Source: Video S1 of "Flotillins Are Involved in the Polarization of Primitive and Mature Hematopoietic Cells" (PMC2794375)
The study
The authors ask how flotillin-1 and -2, proteins associated with membrane microdomains (lipid rafts), are distributed in blood cells at rest, during migration and during contact with other cells. They examine T cells, monocytes and primitive CD34+ hematopoietic cells, mostly in fixed, immunostained samples.

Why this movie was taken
It is the live-cell part of the work on primitive cells. Human CD34+ cells were isolated from umbilical cord blood, transfected by nucleofection with a flotillin-2-EGFP plasmid, and filmed alive one day later on an Axioplan 2 fluorescence microscope with a 100x oil objective. Green reports flotillin-2-GFP; no second marker is described. The file is a single small panel (74 by 107 pixels, 14 frames). The whole field looks green and the cell outline is visible; whether a transmitted-light image is combined with the fluorescence is not stated. No clock or scale bar is visible in the frames supplied, and the frame interval and pixel size are not given.

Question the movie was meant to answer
Where in a living CD34+ cell is flotillin-2-GFP found, and does its distribution change over time as the cell moves or changes shape?

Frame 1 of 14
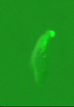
This is a single human CD34+ hematopoietic cell that is already strongly polarised, with flotillin-2-GFP concentrated at one end. Flotillin-2 is known to be anchored by acyl chains to the cytoplasmic face of membranes, where it assembles with flotillin-1 into large oligomers at the plasma membrane and on endosomes. Migrating leukocytes generally push an actin-rich front forward while myosin contracts the rear into a knob-like uropod, which gathers certain adhesion receptors and raft-associated proteins. The movie asks whether flotillin-2 holds a fixed place in such a polarised cell or redistributes as the cell moves and reshapes.

Here the cell is elongated and narrows at one pole to a neck ending in a small rounded knob. Flotillin-2-GFP is brightest in that knob, with a second, more diffuse pool in the adjoining cell body, possibly endosomal; the broader opposite half carries little signal. The paler flank and small granules look like transmitted-light relief, so I would not count them as flotillin.

The knob resembles a uropod, but one frame cannot show which end leads. Extra membrane folded into the knob, or its thickness, could also brighten it, and the reporter is expressed from a plasmid, so its level may exceed that of the native protein.

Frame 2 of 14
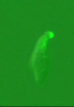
The cell is drawing its flotillin-rich end inward. The knob has moved a short way toward the cell body while the opposite tip has hardly moved, so the cell has shortened instead of shifting or travelling as a whole. The broad half between them has begun to bulge slightly at one flank. Myosin contraction at the knob end, pushing cytoplasm into the wider half, would explain this, and it favours the knob being a rear uropod. Elastic recoil after a weak attachment lets go would look similar.

Flotillin-2-GFP moves with the knob as a compact cap. The neck keeps a weaker but real signal, about two thirds of the second pool's in both frames, so the cap and pool are joined by a dimmer stretch, not cut off from each other, and nothing visibly passes along it. This is as expected if most of the protein is held in the knob's membrane. The pool shifts along with the knob and looks slightly dimmer, but a small focus change or bleaching could account for that. Granules in the middle of the cell have rearranged slightly, consistent with cytoplasm being displaced.

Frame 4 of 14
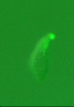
The cell is still shortening, now from both ends, losing about a tenth of its knob-to-tip length over these two steps. The flotillin-rich knob comes a little closer to the body, while the opposite tip becomes blunter and pulls back, although its edge is faint. The pale flank of the broad half meanwhile spreads outward as a faint bulge. Neither pole advances, so this is a change of shape rather than locomotion, and the case for the knob being a trailing uropod remains open. Cortical contraction, or weaker adhesion at the far tip, could shorten the cell; the bulge could be displaced cytoplasm or the start of a protrusion.

At the knob, the pale lobe beside the bright cap is drawn in or turns out of view, leaving a rounder knob set almost directly on the body. Flotillin-2-GFP stays concentrated there through this remodelling, which suggests stable retention. In T cells, flotillin-2-EGFP expressed alone is mostly mobile and becomes nearly immobile in caps when flotillin-1 is co-expressed, with actin needed to hold it (PMC3131241). Partnership with the cell's own flotillin-1, or cortical links, may therefore be needed here. The second pool also keeps its place next to the knob, with a smoother texture.

The mid-cell granules edge toward the knob, which gives no support for cytoplasm being pushed into the broad half.

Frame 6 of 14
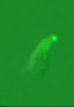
The flotillin-poor end is now putting out a definite protrusion, growing from the flank that had been bulging. This corner pushes beyond the cell's earlier outline, broad at first, then sharpens into a thin, faint point, while the old tip beside it draws back. Actin assembly probably drives this, although actin is not labelled, and the front may be turning toward that side. This strengthens the case that the broad end leads and the knob is a uropod, but the cell body has not yet followed.

The knob meanwhile swings sideways, away from the new protrusion, and most of that shift comes early. The neck and adjoining body move with it, so the cell's long axis pivots, perhaps because the rear is loosely attached.

Flotillin-2-GFP remains a compact cap on the knob, and the protrusion carries no more than the faint signal found elsewhere in the broad end. The second pool travels behind the knob and dims by about a tenth, as does the knob; loss at the same rate in both places points to bleaching rather than to flotillin moving from one to the other. Granules near the pool now spread away from the knob, reversing their last shift.

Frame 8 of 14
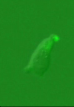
The flotillin-poor end is consolidating its new protrusion without gaining ground. The thin point thickens into a blunt foot at about the same place, while the old tip keeps retracting and the edge between them turns concave. Probably actin is filling in the foot while the neighbouring cortex pulls back. The opposite flank bulges outward, and the knob edges farther from the foot, so the body still is not following. This weakens my inference that the broad end leads; the cell is reshaping in place.

At the knob, the neck becomes more distinct and a pale lobe shows again beside the cap. Flotillin-2-GFP occupies only the knob's outer side, so it does not simply fill the whole swelling, which argues against thickness alone explaining its brightness. The lobe may have rotated into view, although focus and illumination also change here, so I would not interpret the cap's slight dimming. The second pool shifts slightly with the knob, still separated from it by a dimmer neck.

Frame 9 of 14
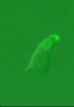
The cell holds its polarity with little net movement: the foot and old tip pull in by barely more than frame-to-frame variation, so the protrusion still has not become forward travel. The clearer change is in the knob, where flotillin-2-GFP now appears as a crescent along the outer margin, with a dimmer centre open toward the cell body. A protein lining the inner face of the plasma membrane would give this pattern when the knob is seen in section, so the "compact cap" of earlier notes may have been an unresolved curved sheet. A slight focus change or turning of the knob probably revealed it. Real rearrangement, or vesicles clustered under the membrane, remain possible.

The pale lobe beside the crescent is rounder and better defined, yet still lacks strong signal, so flotillin-2 stays restricted to part of this pole. The second pool remains in the body behind the dim neck, its brightness hard to compare because the whole field has brightened.

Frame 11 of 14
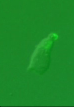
The cell is withdrawing the foot it put out from its flotillin-poor end. The foot shortens and narrows over both steps, while the old tip beside it shifts back only slightly. A protrusion that fails to attach firmly is often lost this way, as actin assembly slows and the cortex pulls back; neither is labelled here. With no body movement behind it, the foot now looks like an abandoned probe, so the movie still does not show which end leads. A small bump also becomes clearer on the pale flank, perhaps a minor membrane protrusion.

The knob swings slightly back across the cell axis and outward. Its flotillin-2-GFP crescent becomes a smoother arc, with the brightest part shifted along the outer margin toward the pale lobe. Turning of the knob could explain the shift as well as flotillin sliding within the membrane. The knob also dims by nearly a fifth while the second pool barely changes, so bleaching of the whole cell does not explain this step by itself. Turning, focus or some flotillin leaving the knob are all possible, and the pool shows no matching gain. Lobe and arc now read as one rounded swelling, still labelled mainly on one side. The second pool stays behind the dim neck, with no visible transfer between them.

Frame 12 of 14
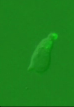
The cell keeps drawing in its flotillin-poor end. The foot thins to a narrow spike and its point recedes by a little less than in each of the two steps before, while the old tip pulls back slightly and becomes rounder. Withdrawal is therefore steady, and nothing here shows the point held to the substrate; a protrusion that never attached firmly remains the simpler reading. Cortical contraction would produce it, though no motor or adhesion is labelled. The cell body still does not travel.

Flotillin-2-GFP stays on the same outer side of the knob, while the neighbouring lobe remains poorly labelled. The arc looks thicker and its hollow less distinct, with little change in total knob signal. The mid-cell granules also fade, so a focus shift probably contributes, and I would not call this flotillin redistribution.

In the second pool, a small bright spot at the edge farthest from the knob stands out a little more, but a weaker spot lies near the same place in earlier frames, so this is not a new cluster. Clustered vesicles, perhaps endosomes, could make it, but no organelle marker confirms that. No signal visibly crosses the neck.

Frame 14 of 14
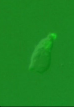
The cell finishes the movie by slowly drawing in what is left of its spike. The point recedes over both steps, by less than before, and ends blunt, so most but not all of the earlier protrusion is gone and the flotillin-poor end is left fuller and rounder. Cortical tension could pull in such a point, although neither actin nor myosin is labelled. The knob swings slightly toward the pale flank without a clear change in cell length, and the body still makes no clear advance.

Flotillin-2-GFP keeps to the knob's outer side, with the hollow distinct again and the adjoining lobe poorly labelled. Mid-cell granules reappear in part, then are weak again at the end although the knob's hollow remains clear. Focus alone therefore does not account neatly for both; the granules may also be moving in depth. The second pool's far-edge spot drops back to its earlier contrast, so vesicle clustering remains unproven.

Throughout this movie flotillin-2 stays polarised while the opposite end extends a protrusion and largely withdraws it. Knob and pool both end at about half their starting signal, as bleaching would produce, without changing which pole is enriched. That fits stable retention in a uropod-like pole, but without sustained migration, one cell expressing the reporter from a plasmid cannot show that this pole trails.

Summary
This CD34+ cell keeps a stable internal polarity while its outline changes. Flotillins are known to anchor to the inner face of membranes and to oligomerise, and retention at one pole probably maintains the asymmetry. In T cells, flotillin-2-EGFP expressed alone is mostly mobile and is held in caps only when flotillin-1 is co-expressed (PMC3131241), so retention here may depend on the cell's own flotillin-1. No interval is given, so times are frame numbers.

In frame 1 the cell is elongated, with flotillin-2-GFP concentrated in a knob at one end and a weaker pool in the adjoining body. By frame 4 both ends have drawn inward, probably by cortical contraction, while one flank of the flotillin-poor end begins to bulge. In frames 5 and 6 this bulge becomes a foot, which holds to about frame 8, while the knob swings sideways. From frame 9 the knob signal resolves as a curved layer on its outer side. The foot's point then recedes steadily, narrowing to a spike and largely withdrawing by frame 14.

The cell ends about a quarter shorter and rounder, mostly because the flotillin-poor end retracted; nearly all the shortening is over by frame 8. There is no sustained migration. Knob and pool both fall to about half their starting signal, as bleaching would do, although the knob dims faster than the pool between frames 9 and 11. Actin, myosin and adhesion are unlabelled, so their roles are inferred.

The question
The movie answers this partly. Flotillin-2-GFP lies mainly at one pole, in a uropod-like knob, with a second pool in the nearby body (frames 1, 4, 8, 11 and 14). This distribution persists through shortening, knob swinging and foot extension and withdrawal. The foot shows only a faint signal like that of the rest of the broad end, with no flotillin concentration (frames 6 to 12). Within the knob, the cap becomes a crescent from frame 9. The brightest pixels are clipped up to frame 6, which could hide structure, but not in frames 7 and 8, so focus, turning or a real rearrangement must contribute.

The movie does not show how the cap formed, or whether it trails during migration, because the body never clearly travels. It is one transfected cell, without a membrane or free-GFP control.

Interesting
1. Flotillin-2-GFP labels mainly the outer side of the knob, while the adjoining lobe stays poorly labelled (frames 8, 11 and 14). The pole may contain distinct membrane domains. I am fairly confident of the asymmetry, less so of its cause. Confocal stacks with a general membrane dye and CD133, a raft-associated protein concentrated in the uropod of migrating CD34+ cells (PMC10967083), would test it.

2. The body pool stays behind a neck that is dimmer but not empty, at roughly half to three quarters of the pool's signal throughout. The pool could be endosomes supplying or receiving cap flotillin, or a separate store. In T cells, singly expressed flotillins also occur in intracellular structures within the uropod (PMC3131241). Its persistence is clear, but its identity is a guess. Endosome markers, and photobleaching the cap to watch recovery, would distinguish these.

3. Flotillin polarity outlasts the loss of the foot and the retraction of the opposite end. Maintaining this pole may not require a stable protrusion there. I am moderately sure, since the movie is short. In neutrophils and T cells, flotillin capping needs a dynamic actin cytoskeleton but largely survives myosin inhibition (PMC2671458, PMC3131241). Inhibiting actin assembly or myosin separately, while imaging flotillin and actin, would show whether CD34+ cells hold their cap in the same way.

